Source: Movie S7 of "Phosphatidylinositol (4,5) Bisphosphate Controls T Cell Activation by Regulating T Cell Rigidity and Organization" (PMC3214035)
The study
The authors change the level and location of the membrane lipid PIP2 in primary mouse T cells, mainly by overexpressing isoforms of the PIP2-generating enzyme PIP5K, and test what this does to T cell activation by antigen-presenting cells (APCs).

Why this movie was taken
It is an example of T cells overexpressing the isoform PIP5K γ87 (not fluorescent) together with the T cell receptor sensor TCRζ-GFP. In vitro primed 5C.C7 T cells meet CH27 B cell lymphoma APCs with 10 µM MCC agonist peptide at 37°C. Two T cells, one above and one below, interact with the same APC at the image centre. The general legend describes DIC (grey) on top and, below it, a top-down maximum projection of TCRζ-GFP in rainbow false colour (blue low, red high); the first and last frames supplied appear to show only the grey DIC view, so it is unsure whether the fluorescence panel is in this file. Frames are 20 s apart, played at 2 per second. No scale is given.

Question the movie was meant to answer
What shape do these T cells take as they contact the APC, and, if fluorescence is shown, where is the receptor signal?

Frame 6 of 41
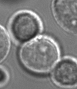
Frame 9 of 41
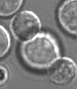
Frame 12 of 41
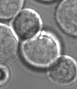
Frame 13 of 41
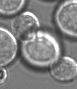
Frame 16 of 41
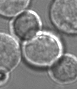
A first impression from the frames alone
Both T cells couple firmly with almost no spreading, from the first minutes onward. Frames: both T cells go from loose contact to a lasting flat or gently curved face at about frame 6. Each body stays round or compact, flattened only where it meets a neighbour; the one exception is a brief corner on the lower T cell in frame 7. Known: 5C.C7 T cells on CH27 APCs usually form a broad transient lamellum at coupling, so the early absence is more telling than late roundness. Inference: a cortex anchored or stiffened by excess PIP2 could allow adhesion while limiting spreading. One movie without a control cannot show this, and a thin or out-of-plane lamella could escape DIC.

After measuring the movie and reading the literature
T cells stick without spreading: authors' own example
Two T cells given an enzyme that makes extra PIP2 attach firmly to one antigen-presenting cell while staying compact, which is what the authors chose this movie to show and had already counted across many cells.

A T cell that meets its antigen-presenting cell normally spreads a broad, short-lived lamellum over it and then rounds up. The first reader noticed that the T cells in Movie S7 skip the broad phase. That is right for 2 of 2 cells in this movie, and it is the reason the authors published it. What cannot be tested here comes first: the moment of coupling is uncertain, only one DIC plane is shown, the receptor channel is missing, and nothing measures stiffness.

Both T cells are free in frame 2, touch the APC in frame 3 and stay attached from frame 6. The upper contact is 0.67-0.81 of body width and the lower 0.59-0.69 over two readings. Controls S12 and S8 give 0.93-0.97 at coupling. The lower cell is not wholly free of protrusion: a small process appears in frames 4-5 and a corner in frames 7-8.

Several measurements limit the claim. Controls later fall to 0.57-0.69, so only the first frames are informative. Movie S4, also gamma87, scores 0.64-0.68 although a neck is visible, so the ratio alone does not identify a missing lamellum. The missing lamellum itself repeats in 0 of 2 other gamma87 movies: S15 stretches to a length/width of 1.32, and S4 shows a neck. The gamma90 cell in S13 also extends wedges.

The source paper reports the observation outright. The Movie S7 legend says that a lamellum cannot be detected, particularly for the top cell; the Fig S4A legend says none on top and a very small one below. Fig 4A gives ratios of 1.02 in controls and about 0.88 with gamma87; Fig 4B gives about 32% of gamma87 couples without a lamellum, against none in controls. The authors infer rigidity and propose that ERM proteins stay active.

The shape is therefore seen and published; the cause is inferred. Against a simple dose rule, knockdown and PIP2 blockade left the interface unchanged, and blockade gave about 11% of couples without a lamellum. A brief missed lamellum, or weaker protrusion, remains possible for these two cells. The nearest other paper opened, PMC4523204, describes the normal lamellum in the same system and not this phenotype. Nothing of substance is left as new, apart from an untestable hint that couples differ in an all-or-none way.

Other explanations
1. A brief lamellum was missed (20 s sampling, frames 3-5, or outside the focal plane). For: the legend says coupling 'cannot be timed precisely'; the APC shifts widely in frames 1-5; controls relax fast (S8 0.95 to 0.69 in 6 frames). Against: the visible wide phase in S8, S12, S15 spans 2-4 frames. About 30%, not excluded by any test possible here.
2. Less active protrusion (weaker signalling or actin) rather than a stiff cortex. For: proximal signalling falls, though only slightly for gamma87 (Fig 3D). Against: the Fig S5 legend says PIP5K overexpression does not impair ERM expression, coupling or F-actin amounts (figure not available). About 15%.
3. Passive crowding or weak adhesion. For: neighbours press on the upper cell from about frame 12. Against: contact lasts 36 frames (6-41), and the authors selected couples with TCR clustering; I could not check clustering in this DIC-only file. About 10%.

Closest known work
PMC3214035 (source, opened): same movie, same cells, same observation and same interpretation, with controls and counts; nothing differs except our per-frame ratios. PMC4523204 (opened, selected passages): nearest independent paper, describing the wide transient lamellum of normal 5C.C7/CH27 couples; same system, no PIP5K overexpression in the passages read. PMC4865508 (opened by keyword, only reference hits): review citing the source. PMC4523178 (not opened, search text only): modest actin interference affects lamellal signalling. PMC7013973 (not opened, search text only): active ezrin and cell stiffness by AFM. Left as new: nothing of substance.

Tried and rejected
Automatic width near the contact: rejected, it leaks into halos. First frame statistics: wrong axis for greyscale, redone. Chord ratio as a lamellum detector: rejected as sufficient, since S4 scores low with a visible neck. Late roundness as evidence: rejected, because controls S8 and S12 reach 0.57-0.69. 'Only exception is frame 7': rejected.

